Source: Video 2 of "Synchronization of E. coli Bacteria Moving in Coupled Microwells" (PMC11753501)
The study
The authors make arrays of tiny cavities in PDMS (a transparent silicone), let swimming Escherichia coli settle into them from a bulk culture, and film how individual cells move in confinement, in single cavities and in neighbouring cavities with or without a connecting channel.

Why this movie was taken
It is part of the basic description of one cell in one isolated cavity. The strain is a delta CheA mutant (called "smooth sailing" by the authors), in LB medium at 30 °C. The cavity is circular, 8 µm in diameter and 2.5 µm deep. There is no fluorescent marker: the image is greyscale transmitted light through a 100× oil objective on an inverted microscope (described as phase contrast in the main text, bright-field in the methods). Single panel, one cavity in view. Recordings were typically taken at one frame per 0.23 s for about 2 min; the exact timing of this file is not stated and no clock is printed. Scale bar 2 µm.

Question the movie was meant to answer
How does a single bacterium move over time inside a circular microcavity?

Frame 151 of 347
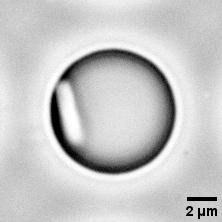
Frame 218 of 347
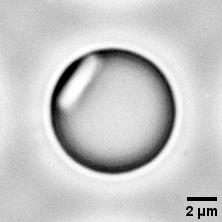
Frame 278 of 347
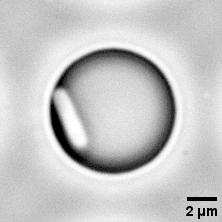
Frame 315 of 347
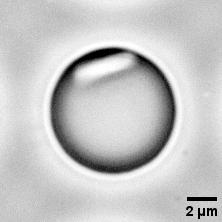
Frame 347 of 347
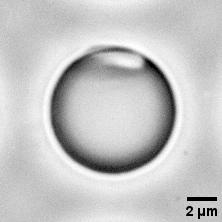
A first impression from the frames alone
The rear of the cell may rise out of the cavity over the rim while the nose keeps orbiting inside. Seen: at frames 327 and 347 the rod looks short and a faint continuation of its rear lies across, and slightly outside, the cavity edge, while the front stays bright inside. At frame 169 the rod also looks short, with its rear fading into the rim. Inference: the notes call this pitching, but pitching within a 2.5 µm deep space may be too small an effect. A stiff rod about 4.2 µm long and 1 µm wide could tilt only about 28 degrees there, giving a projected length near 3.8 µm. The measured 3.3 µm (frame 169) and about 3.6 µm (frames 325-328) are shorter and would need about 2.9-3.2 µm of height. A tail lifted over the edge of an open face would also explain why the nose turns inward in these stretches, because the rear is no longer held in by the side wall. These could be partial exits, with the flagella in the liquid above. Against this, the rim could simply hide or refract the faded rear, and the open face is itself inferred.

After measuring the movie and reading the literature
A trapped bacterium's tail may poke out
In three short episodes, one E. coli cell circling inside a tiny open pit shows its tail end faded and lying across the pit's edge while its nose stays inside, as if the tail had tipped up, though the images cannot show how high it went.

The height of the tail was never measured, and no sealed-pit, immobile-rod or optical control exists here. The claim that the tail leaves the pit is therefore untested; what follows is what the images do show.

One non-tumbling E. coli circles an 8 um pit for about 80 s (11 turns). In three episodes (frames 169-172, 325-328, 345 and 347), plus a borderline frame 241, the nose stays bright inside while the rear fades and its outline lies across and outside the wall. Bright length falls from a median of 4.09 um to 3.18-3.8 um, and signal outside the wall sits 15-22 degrees behind the body centre. The rear tip passes 62 px from the centre in six frames, the front tip in none. The rear, usually the brighter end, becomes the dimmer one, and the body points 1-7 degrees inward instead of about 6 outward. Drift is negligible. The trace follows the rear, so it is not a passing cell.

The reader's height estimate from short bright length is unsafe, because the rear fades before it ends. A better test asks whether a straight rod with the observed nose and direction fits inside the pit at the steepest tilt 2.5 um allows. In 9 of 347 frames, all in these episodes, it does not, by 0.08-0.32 um. That is 1-2 camera pixels and assumes vertical walls. The pit is open: suspension lies above it and a cell crosses it in 330-332. A raised rear is likely (about 80%); a rear on or above the rim is the leading but unproven reading (about 40%). A pit flaring by a few degrees, or refraction at the wall, could produce the rest.

Against the reading: 7 of 8 event frames are slower than the median; unflagged frames 343-344 also show fringe beyond the usual radius; dark area outside the wall tracks neither length nor angle; and some frames are short with no rim trace.

Repetition is poor. None of five other movies shows it cleanly, and only Video 7 was measured: 2 of 453 frames in one cell, 1 rejected frame in the other. Nine viewed exits in Video 1 show no consistent tail-first stage.

Figure 1c,d appears to show this cell but plots only its centroid, and the SI masks everything outside the cavity. The paper reports orbiting and exits; the brief rear-at-rim posture is what remains new. Searches found no description of it.

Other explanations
1. Rear raised but still below the mouth of a slightly flared pit (about 30%). A wall leaning out 2-8 degrees would give the 0.1-0.36 um excess. Against: outline reaches about 0.7 um beyond the ring in five frames, but 0.5 um is also seen in unflagged 344.
2. Refraction or mirror image of a raised or wall-hugging rear by the PDMS wall (about 18%). Against: the front pole touches the same wall all the time and never shows it. This does not exclude height-dependent refraction.
3. Ordinary tilt inside the pit with the rim masking the rear (about 10%). For: bright length depends on the threshold, and the rear's dimming is partly just lying over the dark ring. Against: the fit test; short frames without a rim trace.
4. Passing cell or debris (<3%): real at 131-133 and 330-332, but in events the trace follows the rear.
5. Drift, refocusing, compression (<2%): drift at most 0.26 px.

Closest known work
Opened: PMC11753501 (source), nearest. Same cell, open pit, orbiting and eventual exit. What is left as new is only the brief, reversible rear-at-rim posture during continued orbiting.
Opened, passages only: PMC8112864: bacteria in PDMS wells at least 31 um wide and mostly 22 um deep, collective motion; passages returned show no single-cell rim crossing.
Abstracts only, not opened: PMC12423643 (3D holography of microbes at surfaces), PMC7214458 (E. coli in narrow channels), PMC9365388 (single magnetotactic cells in microchambers), PMC7326100 (E. coli reversals without motor switching).
Six searches gave no paper describing a swimmer with its rear on the edge of an open well. This is a limited search.

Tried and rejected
- The reader's height argument (3.3 um implies 2.9-3.2 um of height) is unsafe: bright length stops where the rear fades while a faint rear continues, so it is not the projected length.
- Dark area outside the wall behind the cell: no correlation with length or angle.
- First Video 7 analysis had its circle fit at the search bounds; discarded and redone.
- Video 7 frame 316: dimmed after a cell passed overhead.
- My earlier wordings that the cell does not slow and that the rear is always dimmer were wrong against a check and are corrected here.
- Link to escape: untestable here. The movie ends with the cell in the pit, and the 9 viewed of 23 candidate exits in Video 1 show no consistent rear-first stage.

